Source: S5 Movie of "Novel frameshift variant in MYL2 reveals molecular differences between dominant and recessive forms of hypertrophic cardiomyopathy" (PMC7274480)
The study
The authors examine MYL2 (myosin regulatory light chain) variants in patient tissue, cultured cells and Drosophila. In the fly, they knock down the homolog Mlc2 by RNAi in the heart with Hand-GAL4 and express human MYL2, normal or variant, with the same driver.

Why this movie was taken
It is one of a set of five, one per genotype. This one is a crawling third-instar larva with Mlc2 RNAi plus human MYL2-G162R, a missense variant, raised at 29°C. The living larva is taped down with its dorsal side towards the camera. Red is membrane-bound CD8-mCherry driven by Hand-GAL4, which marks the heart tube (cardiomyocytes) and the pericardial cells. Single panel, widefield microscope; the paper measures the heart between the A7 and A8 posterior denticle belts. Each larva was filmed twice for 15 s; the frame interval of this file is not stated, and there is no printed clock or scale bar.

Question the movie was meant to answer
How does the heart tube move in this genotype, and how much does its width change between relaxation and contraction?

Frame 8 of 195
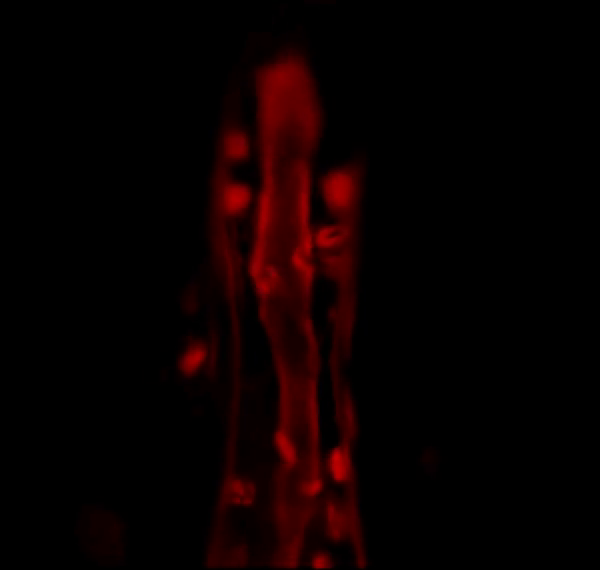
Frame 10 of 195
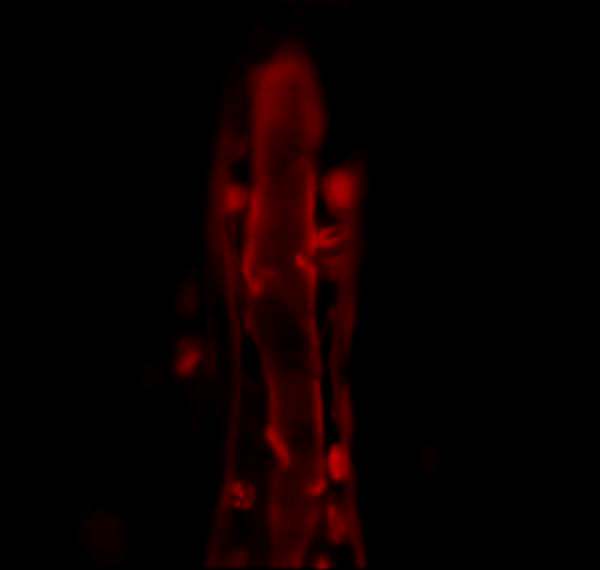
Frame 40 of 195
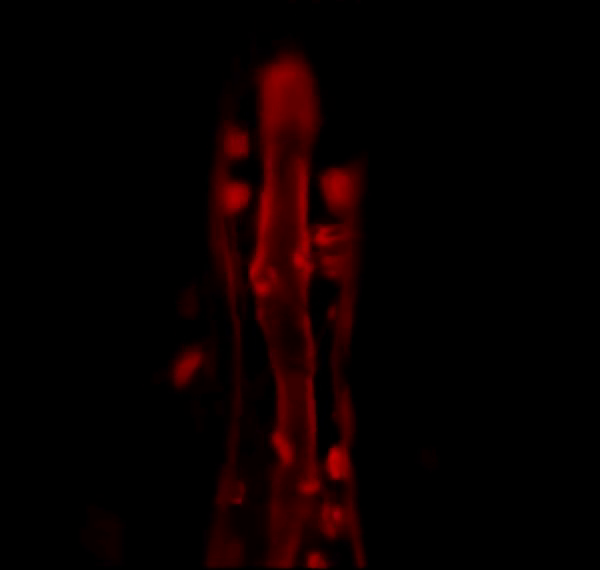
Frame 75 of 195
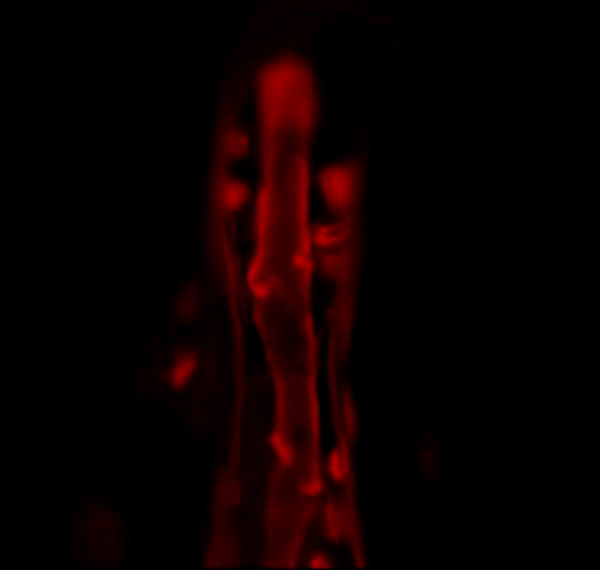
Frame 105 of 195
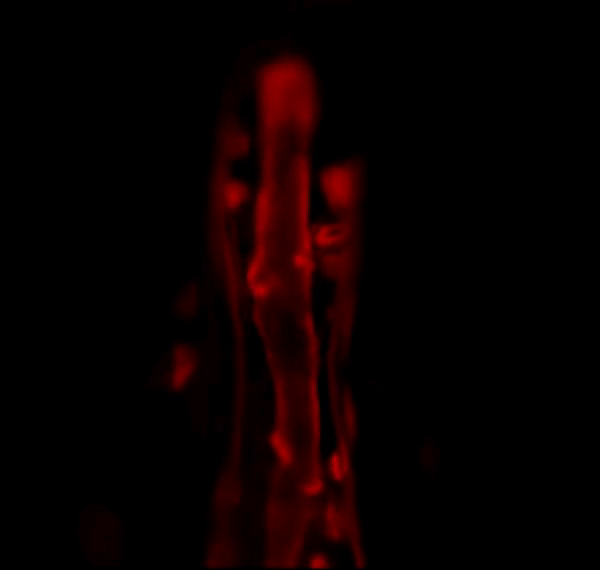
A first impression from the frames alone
The ostial lips draw compact while the heart is still nearly full. Seen: the ostial lips are bunched against the wall in frames 50, 89, 95, 172 and 189, while both cardiomyocyte rows are still fairly far apart. The notes record the same order in consecutive frames (97-99, 103-105, 137-139), including one frame where the tube is still widening. Known: fly ostia are inflow valves formed by specialised cardiomyocytes. Inference: the ostial cells may contract actively ahead of the working wall, so the valve is shut before ejection. Rising lumen pressure could instead fold passive lips, and a focus change could shorten their image. If the closure is active, the light-chain variant acts on valve timing as well as stroke, which a width measurement would miss.

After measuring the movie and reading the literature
Fly heart inlet lips move before the wall
In one beating fly-larva heart, the lips of the first pair of blood-inlet slits are about half folded up when the heart wall has lost only about a fifth of its stroke, and they stretch out again before the heart has refilled, which fits an ordinary inlet valve but does not show what moves it.

What is missing comes first. The movie has no flow, pressure or calcium signal, so it cannot say whether the ostial lips close actively or are pushed shut. There is one animal per genotype, so nothing can be said about the variant. The same measurement was unclear in the control movie and opposite in the frameshift movie.

A larval fly heart fills through slit-like ostia whose lips project into the lumen. The first reader noticed the lips bunched while the heart is still wide. In this one larva the pixels support that, with two corrections.

The movie holds 156 unique frames; two in every ten are copies. With about 3.4 frames per beat, single beats do not resolve the order, so beats were pooled. At the same wall width, 2 of 2 lips of the first ostial pair are more compact on the contracting side than on the filling side, by about a third of their range. The two nearest wall edges show no such difference. At matched wall position, median lip extension is 0.44 after a wide frame (20 frames) and 0.96 after a narrow one (13 frames). Directly measured lip length agrees in two of three intermediate width bins.

Correction one: at 80% width the lips are half folded, not shut; 0 of 36 frames above 90% width have lips below half extension. Correction two: lips also re-extend early, already long at about half width in some frames.

Some results go against a clean story. Frames 80 and 150 keep extended lips after a wider frame. The second ostial pair gives a weak shape effect and no lead in length. One of three pericardial cells shows a brightness loop, so tilt or focus is not excluded; the caudal apex also retracts early, so lengthwise shortening may fold the lips.

A passive inlet valve follows flow direction and so must lead volume in both directions; early activation of ostial cells predicts the same picture. I rate active early contraction at about one in five. In the control, lips stay long through a slow filling phase and compact with the next beat, but width was still rising, so this is weak evidence.

The source paper measures only diastolic and systolic width. The nearest paper I opened describes larval ostia filling the heart in diastole; in grasshopper, active versus passive opening was left undecided. What remains new is a measured lip-to-wall lead in one larva: probably ordinary valve behaviour, of modest interest.

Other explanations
1) Ostial cells are activated and contract before the working wall (reader's inference): about 0.2. For: lips shorten before most of the stroke. Against: lips also lengthen early, which the passive valve predicts equally; activation untested.
2) Lips fold because the heart shortens lengthwise: about 0.15 as main cause. For: the caudal apex also retracts early at matched width (-0.20 [-0.33,-0.08]). Against: the lip effect is larger; the apex is coarse and out of focus.
3) Travelling wave with the ostial segment earlier: about 0.1. For: anterior width lags (+0.15 at y385-425) and left wall y310-330 lags (+0.22), so walls are not all in step. Against: the two wall edges nearest the lips show no lead.
4) Focus or tilt: about 0.1. For: the right pericardial cell's brightness shows a branch difference (-0.18 [-0.30,-0.05]). Against: two left cells do not (+0.04, +0.06, intervals include 0). Not excluded.
5) Repeats, undersampling or time reversal by aliasing: repeats were removed; reversal would need about 7-9 Hz beats (inference, unlikely in a larva).
6) G162R alters valve timing: about 0.03; untested.
(Rivals overlap and do not sum to one.)

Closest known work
Nearest opened: PMC11925464 (read by keyword), larval Drosophila valve cells. It states hemolymph enters through ostia in diastole; its S1 Video caption concerns ostia 'upon systole due to cardiac chamber contraction'. Same: larval ostia working with the beat. Differs: it studies the intracardiac valve, and the passages returned give no lip-to-wall lag.
PMC2672055 (read by keyword), grasshopper: bubbles enter by ostia; authors could not tell active from passive opening. Same open question; other species, flow not lip shape.
PMC10130661 and PMC3003684: search abstracts only, not opened.
Left as new: only the measured lead of lip shape over wall width, in one larva. Six searches returned no such measurement; older insect-ostia papers may lie outside the open subset.

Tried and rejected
Second ostial pair, left lip: shape -0.08 [-0.14,-0.02] versus chamber width, -0.25 [-0.35,-0.16] versus local width, but its length goes the other way or shows nothing (+0.12 [0.03,0.19] and -0.01). I do not claim it for pair 2. Right-lip major axis is noisy because the lip merges with the wall when contracted (correlation with width 0.51). Caudal tip width lags (+0.10 [0.03,0.17]). Control wall y380-420 and frameshift widths track the beat poorly. Late-diastolic closure: main-movie runs of wide frames are too short, and the control pause is not a clean plateau. Original file not available for timing.

